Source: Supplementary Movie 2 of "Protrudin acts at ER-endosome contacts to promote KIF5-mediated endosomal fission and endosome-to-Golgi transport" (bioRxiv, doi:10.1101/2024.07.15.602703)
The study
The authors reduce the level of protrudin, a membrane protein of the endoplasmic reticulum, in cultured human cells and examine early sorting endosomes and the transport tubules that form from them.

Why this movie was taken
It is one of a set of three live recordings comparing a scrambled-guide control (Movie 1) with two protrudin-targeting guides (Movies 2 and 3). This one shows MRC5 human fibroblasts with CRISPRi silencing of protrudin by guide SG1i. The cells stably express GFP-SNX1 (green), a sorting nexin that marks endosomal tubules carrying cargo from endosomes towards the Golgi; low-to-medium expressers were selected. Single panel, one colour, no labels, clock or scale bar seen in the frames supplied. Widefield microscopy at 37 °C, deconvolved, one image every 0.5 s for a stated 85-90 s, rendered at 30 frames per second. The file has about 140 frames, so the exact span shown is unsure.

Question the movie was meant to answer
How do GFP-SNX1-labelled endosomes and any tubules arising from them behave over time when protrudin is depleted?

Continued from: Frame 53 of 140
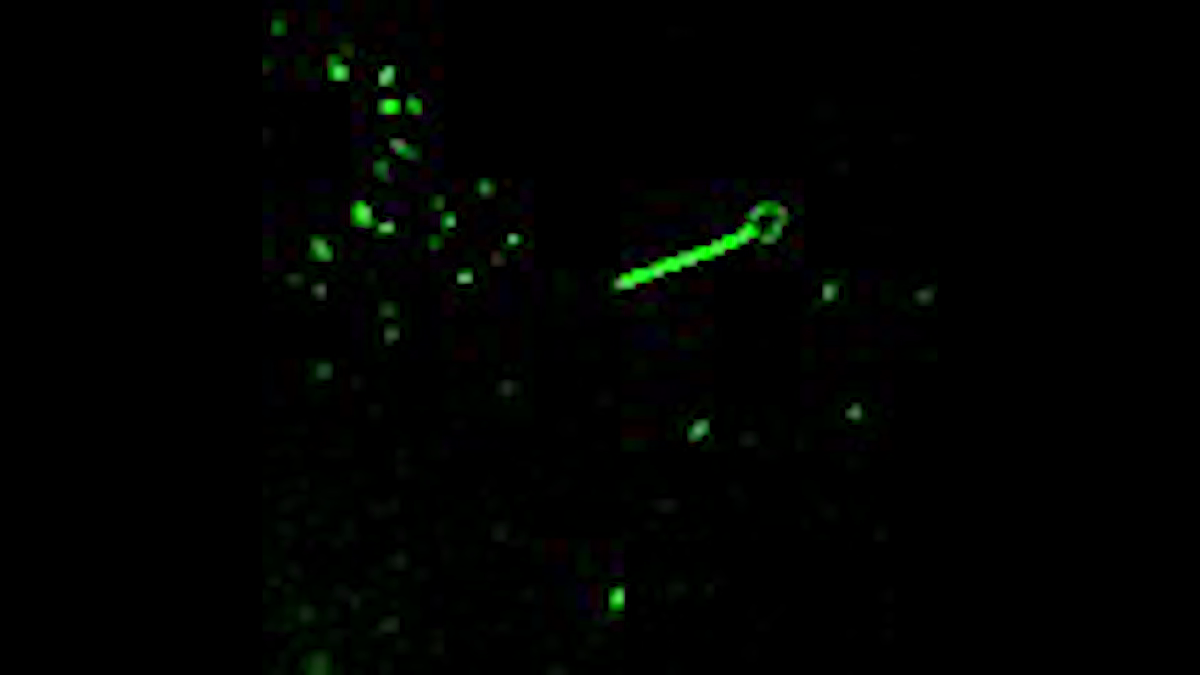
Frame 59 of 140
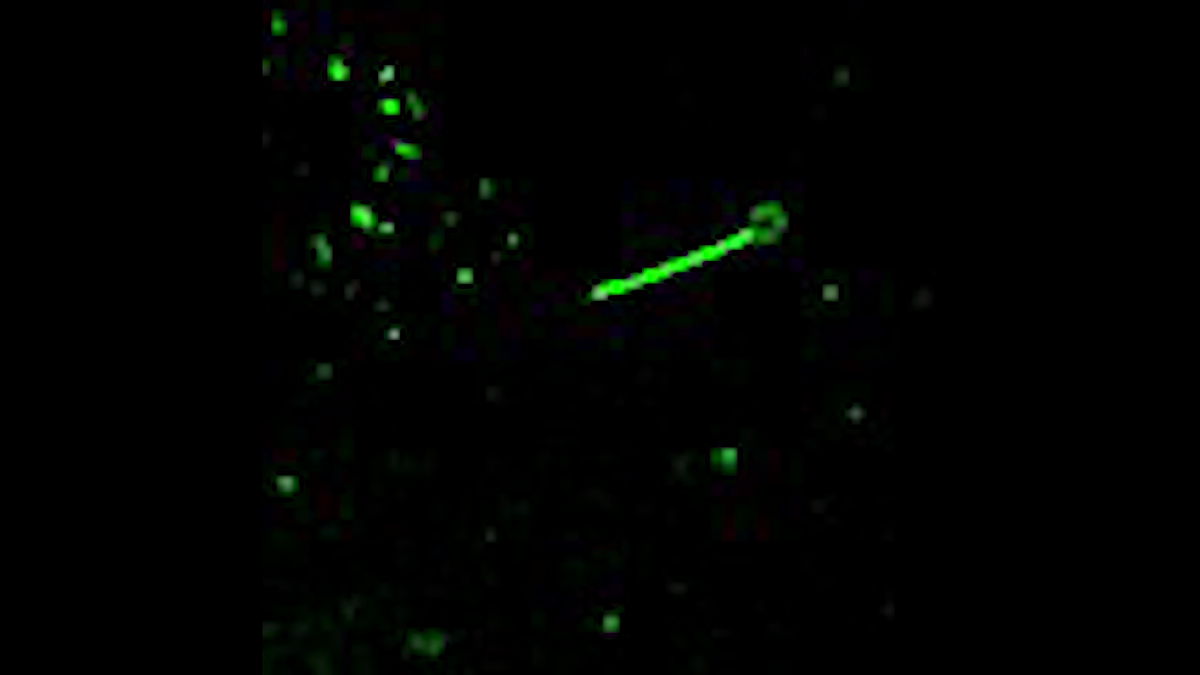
The large endosome keeps lengthening its SNX1 tubule, adding nearly another 20%. The tip takes a large step early, almost halts in the middle, then steps outward again in the last two frames, as expected if motors pull in bursts against a nearly fixed endosome body. SNX1 remains continuous from tip to neck and no piece detaches, so the tubule keeps growing uncut, as a fission defect would predict but cannot prove here. The ring keeps changing shape from frame to frame, probably through rotation or focus, yet its overall coat does not recover: it stays at roughly half its brightness before the main growth, while the tubule's SNX1 signal goes on rising. This fits coated membrane passing from body to tubule, with additional SNX1 binding as curved membrane is made.

Below the tubule, the small endosome jumps sideways as a dim smear, moves toward the tubule and brightens, then reverses and streaks away, if it is one endosome throughout. Such switching again suggests competing motors or a change of track. At the field's edge, another endosome enters and quickly settles.

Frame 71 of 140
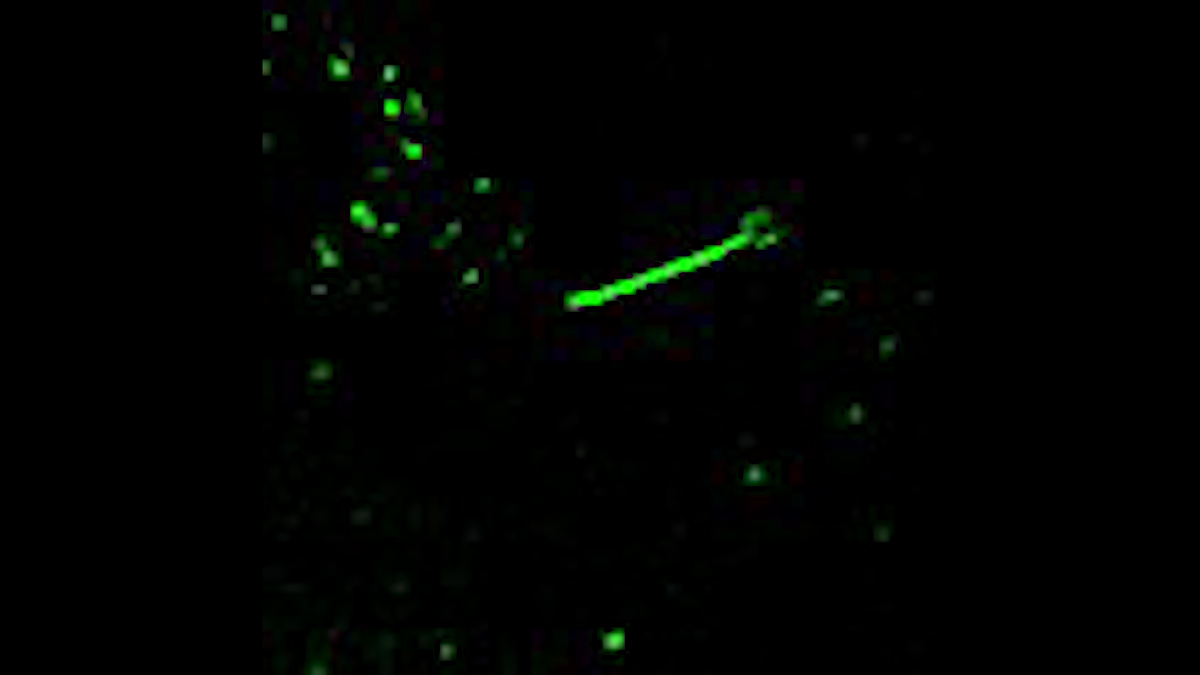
The large endosome still extends its SNX1 tubule without cutting it, adding roughly another 10%. The tip moves quickly at the start and again past the middle of the interval, and creeps or stalls between, so motors still pull intermittently. Its last stretch thickens slightly and bends away from the straight shaft, perhaps following a curved microtubule or meeting an obstacle, while motors keep light tension on it. The shaft stays evenly coated, with no lasting gap. The ring fragments into an upper arc and a separate bright patch over the second half, and the body shifts slightly toward the tubule. The body's coat dims by roughly 30% while neighbouring endosomes hold steady, which favours membrane and SNX1 being drawn into the tubule; SNX1 regrouping into domains, rotation or defocus could contribute.

Near the bottom edge, a dim elongated SNX1 structure becomes two-lobed and separates: one part stays compact while the other drifts off and fades. This could be fission or two touching endosomes parting; if fission, scission is not wholly lost. Below the tubule, an endosome moves away and then returns, if it is one endosome, while another streaks past, so bidirectional transport continues.

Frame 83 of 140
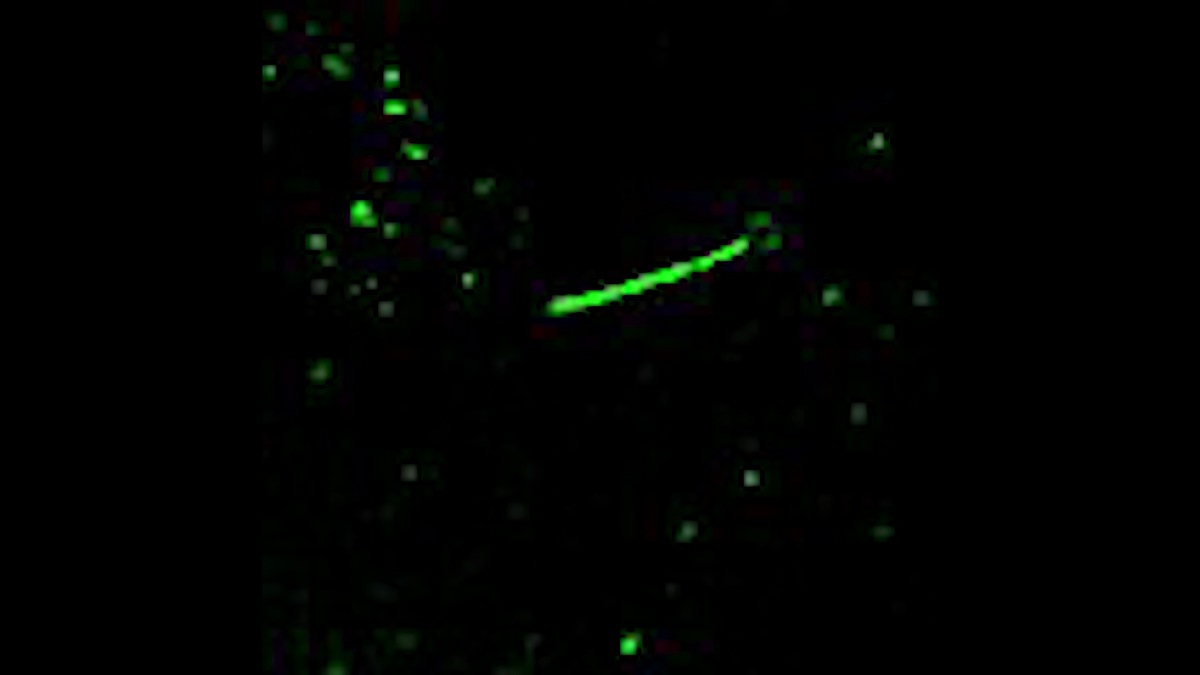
The large endosome is still lengthening its SNX1 tubule, adding only about another 8%. The tip is nearly stalled at first, then advances in two small steps separated by a pause, as expected if motors pull intermittently against rising membrane tension. The bent end merges into a smooth, shallow curve along the whole tubule, which fits a flexible tubule following a curved track better than an end caught on an obstacle.

The ring closes again midway before becoming patchy, so its earlier fragmentation was not lasting and owes something to rotation, focus or shifting SNX1 domains. Its overall dimming is lasting, however: the body now carries about a fifth of the SNX1 signal it had before the main growth, a far greater loss than the general fading of its neighbours, as expected if coated membrane has passed into the tubule. In the last frame the coat looks faint where tubule meets ring, but a similar gap early on closed again. Without separation, I would not call fission.

Elsewhere, two small endosomes, one beyond the large endosome and one well below the tubule, brighten almost in place, either recruiting SNX1 or entering focus. The bright endosome near the bottom edge moves a short way, pauses, then partly reverses.

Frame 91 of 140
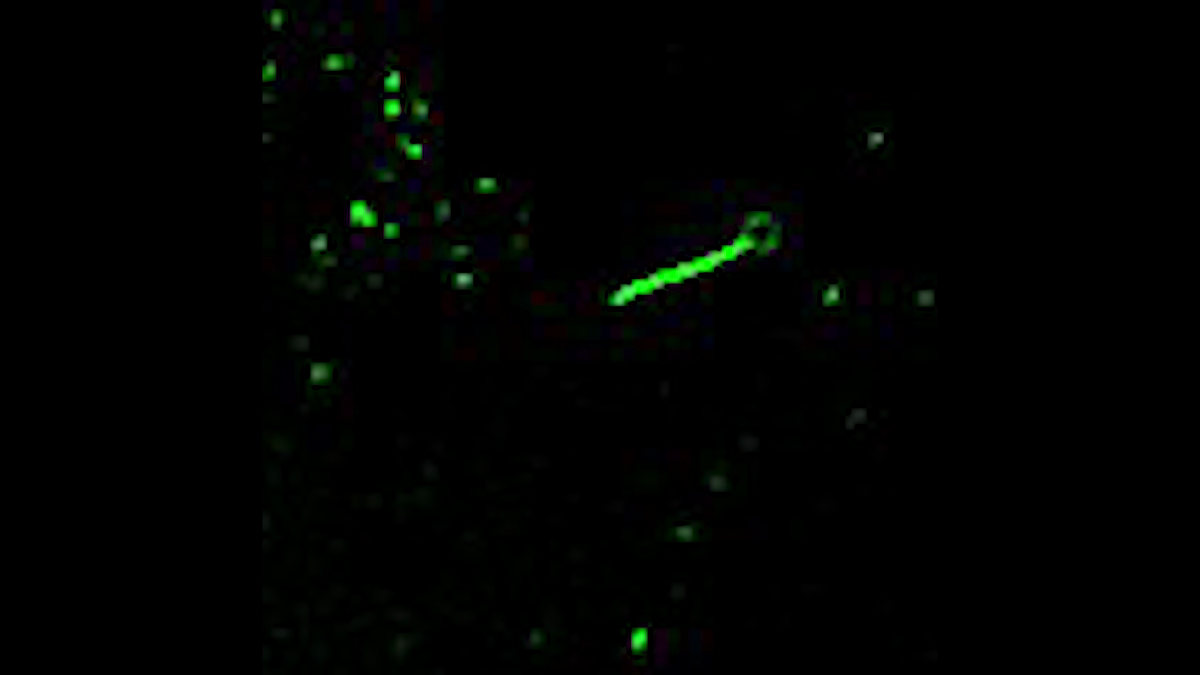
The large endosome's SNX1 tubule stops growing and snaps back. Its tip at first creeps outward, and its last stretch thickens and bends again. The tip then slips back a little before abruptly withdrawing in the final step, leaving the tubule nearly 30% shorter. Motors at the tip probably lost their grip on the microtubule, letting membrane tension recoil the tubule toward the endosome. The disappearance of the bent end fits release of a tip that had been held on a track. No detached piece lies along or just beyond the vacated path, so retraction is likelier than fission. In the same step the whole structure loses about a sixth of its SNX1 signal, while its neighbours do not. SNX1 may fall off as curved membrane is taken back, but a cut fragment that left view within one frame is not excluded. The tubule remains attached: the faint neck filled in and the ring looks more complete, so the gap was again not a cut. Protrudin-depleted tubules can therefore shorten without visible fission.

Below the tubule, a small endosome dims, smears into a short run, then settles, so transport remains intermittent.

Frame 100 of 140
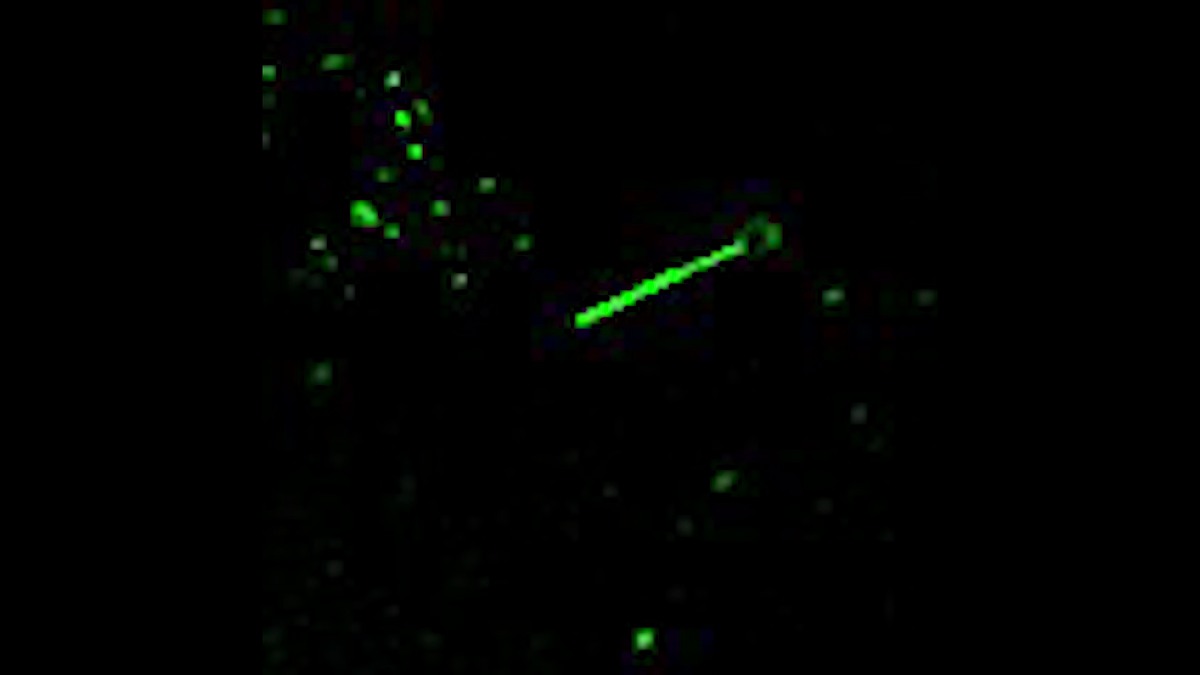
The large endosome is pulling its SNX1 tubule out again straight after the recoil. The slightly wavy tubule straightens within the first few frames while its tip barely moves; the tip then advances fastest around the middle and slows at the end. The tubule gains roughly 25%, more than half of what it lost. It does not retrace its old path: the new one is straight and slightly steeper, and its outer part lies most of a tubule's width to one side of the former curve. Slack taken up before extension is what I would expect if motors regained a grip and restored tension, here probably on a different microtubule from the curved one it had followed. SNX1 still coats the whole shaft, so its curved membrane probably survived the recoil ready for re-extension. The ring closes, then turns patchy and dim again, and the faint neck is within its earlier fluctuations, so I see no fission.

In the cluster, an endosome with a short extension becomes compact without an obvious fragment, perhaps by retraction, and another shifts a short way from its neighbours. The dim endosome beyond the large one fades in place, favouring loss of focus.

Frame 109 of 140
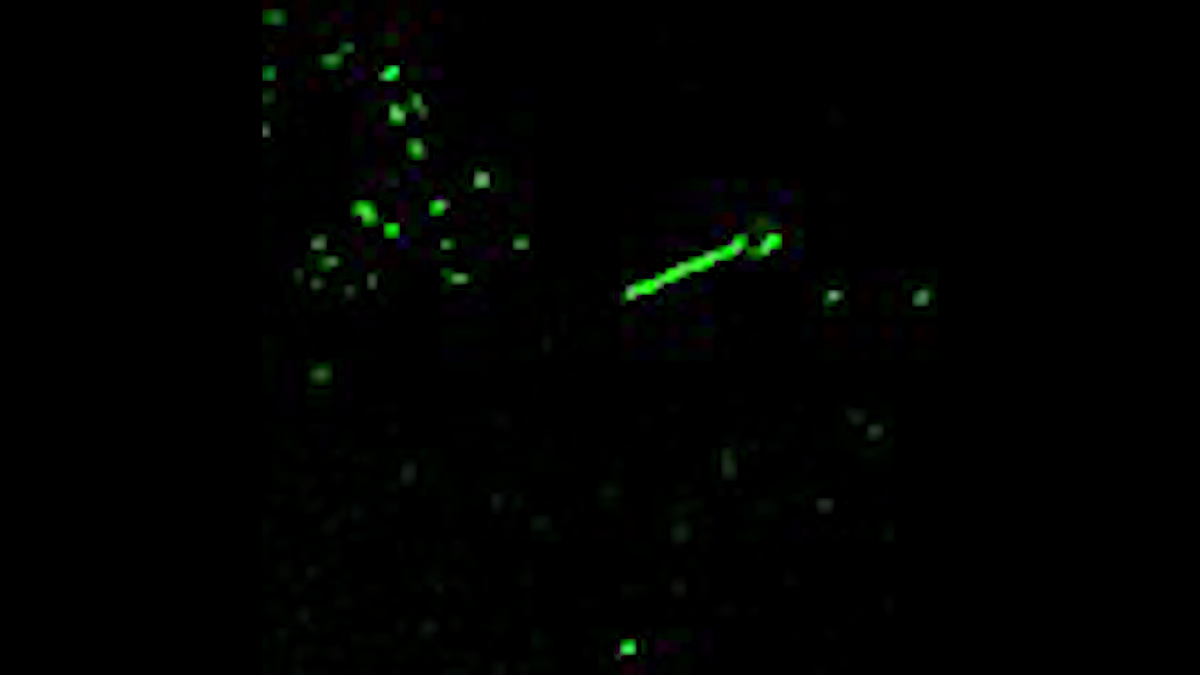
The large endosome's SNX1 tubule recoils again, losing about a third of its length within the first few frames, then regains a little and nearly stalls. As it withdraws, its outer end appears as a dim, thin streak, probably because the tip moved during the exposure, although sparser SNX1 on a stretched end could look similar. Tension most likely pulled the tubule in after motors lost their grip a second time. No fragment appears beyond the new tip, so retraction remains likelier than fission of the end. This recoil goes further than the first, leaving the tubule about 15% shorter than it was then, so there is no sign of a fixed stopping length; remaining motors or SNX1-stabilised membrane may still keep it from collapsing fully. The body's coat nearly doubles in brightness as the tubule shortens, mainly on the far rim, and stays brighter to the end of the interval, which supports coated membrane returning to the body. The tubule still appears joined at its neck.

The small endosome beyond the large one brightens again in place, supporting a focus change. Below the tubule, another stretches, dims and edges toward it, so transport continues.

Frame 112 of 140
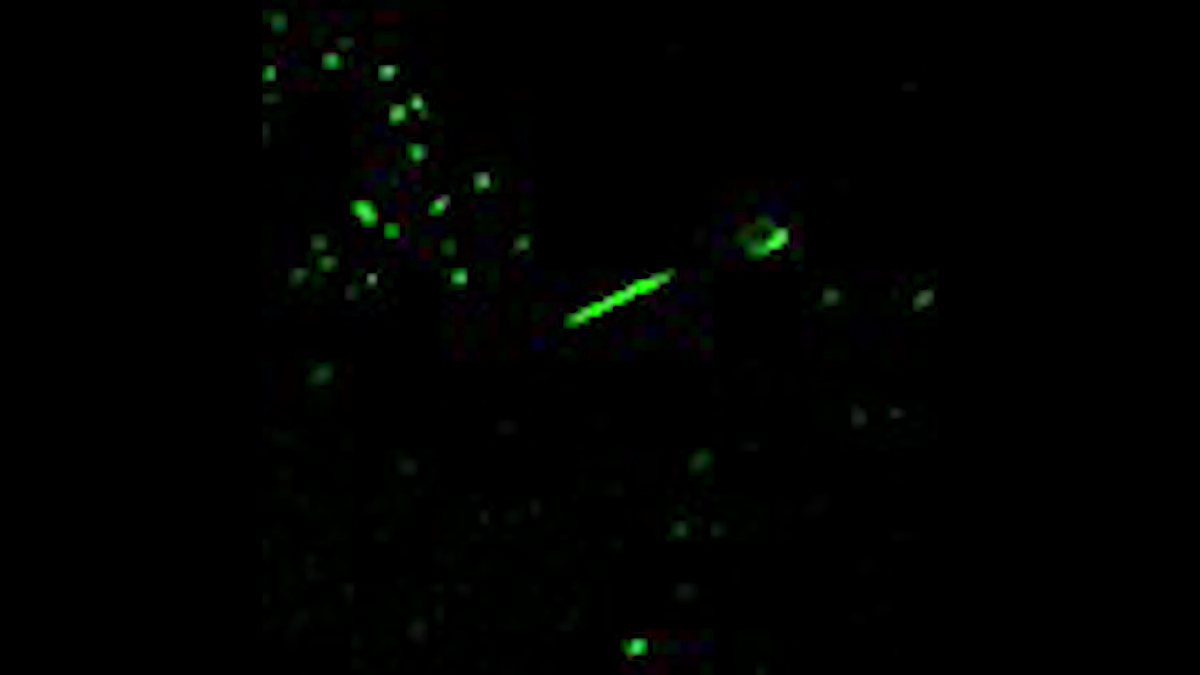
The large endosome finally releases its SNX1 tubule. Between the first two frames the connection breaks at or near the neck, and dark space opens between tubule and ring. The tip advances by about a tenth of the tubule's length in that step while the base pulls away further, so the tubule shortens by about 20%, as if membrane under tension relaxed toward its leading end or a little stayed with the ring. The freed carrier then moves as one straight, evenly coated rod along its old line, quickly in the next step and more slowly in the last. Unlike the earlier faint necks, this gap widens every frame, so I read it as fission. Motors still gripping a microtubule probably pull the carrier away, and their force may have helped break the neck.

Scission is therefore not abolished in this protrudin-depleted cell, and it happens near the tubule's base, where spastin normally promotes it in these fibroblasts (PMC5412567). The tubule stayed attached for most of the movie, perhaps 50 s, which fits delayed fission but needs the control. The SNX1 ring left behind is open, then patchy, much as before.

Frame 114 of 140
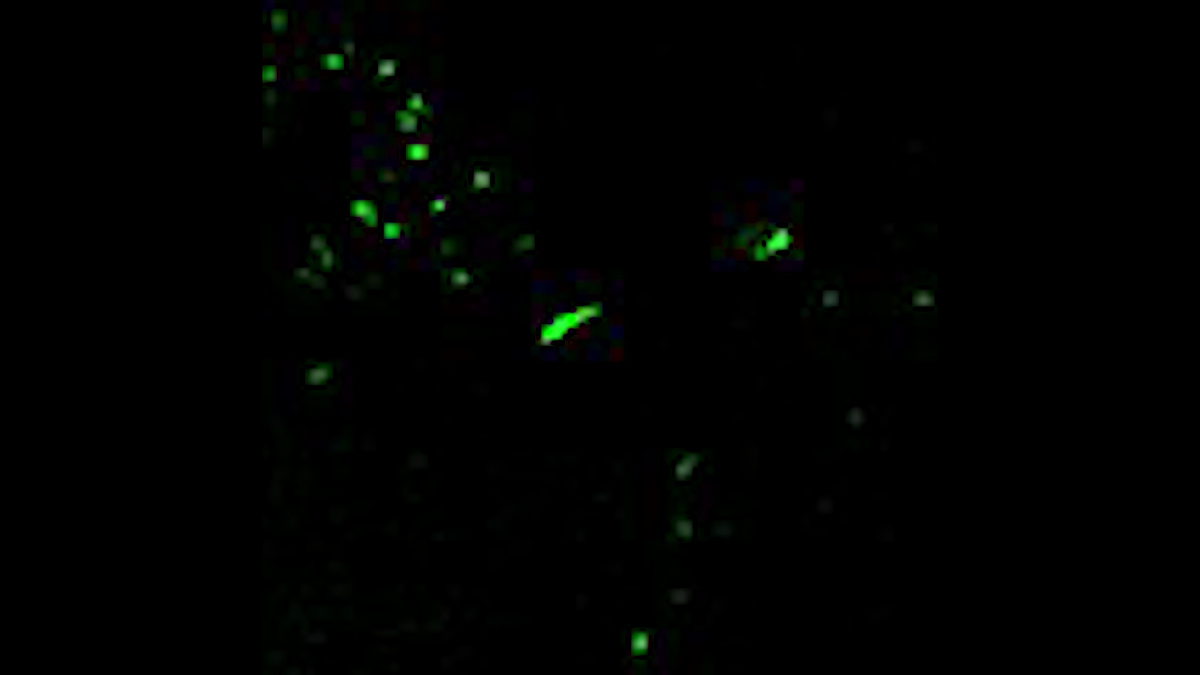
The freed SNX1 carrier compacts as it travels, shortening by about 40% in roughly a second. Its rear end advances at a similar pace in both steps, while the leading tip moves about half as far in the first and barely creeps in the second. By the end the leading half is thicker and the carrier slightly bent, no longer the even rod seen just after fission. With its anchor to the endosome gone, membrane that motors had held stretched is probably relaxing toward a leading end that is slowing, perhaps still gripped to its track. Motors along the shaft pushing the rear forward, or the carrier tilting out of the focal plane, could contribute.

The gap to the parent endosome keeps widening, and no new tubule has emerged, which confirms the fission. The parent keeps a bright SNX1 patch on the rim opposite the cut, while the rest of its ring dims, within its earlier fluctuations.

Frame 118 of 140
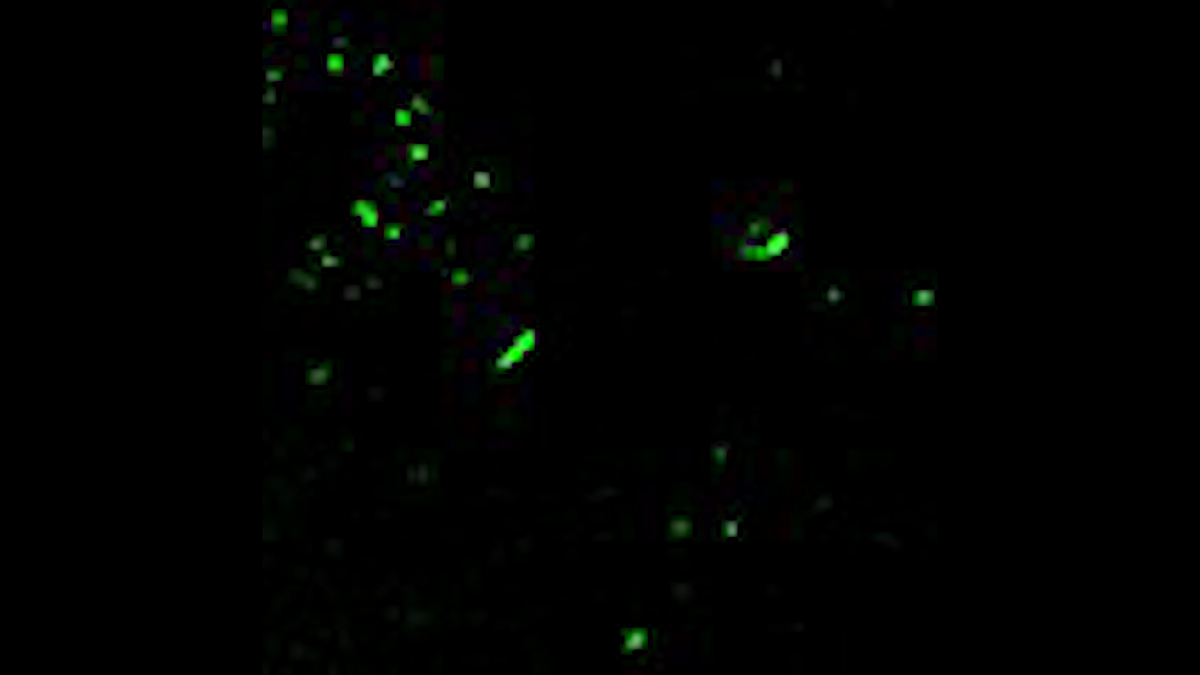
The freed SNX1 carrier finishes collapsing, then stretches out again along a new direction. In the first two steps its rear catches up with a nearly stalled leading end, leaving a short, bright, rounded body. This supports the idea that membrane once held under tension was relaxing toward a slowing front. In the next step a narrower leading end reaches forward, and by the last frame the carrier is a slim rod again, tilted more steeply than before and still moving away from its parent. Motors probably re-engaged a microtubule, perhaps a different one at a crossing, and pulled the SNX1-coated membrane back into a tubule. A rod that tipped end-on while turning, then lay flat again, would look much the same.

The parent endosome keeps its bright SNX1 patch while the rest of its ring partly refills, and no new tubule emerges. After release, then, this protrudin-depleted carrier remains mobile and deformable.

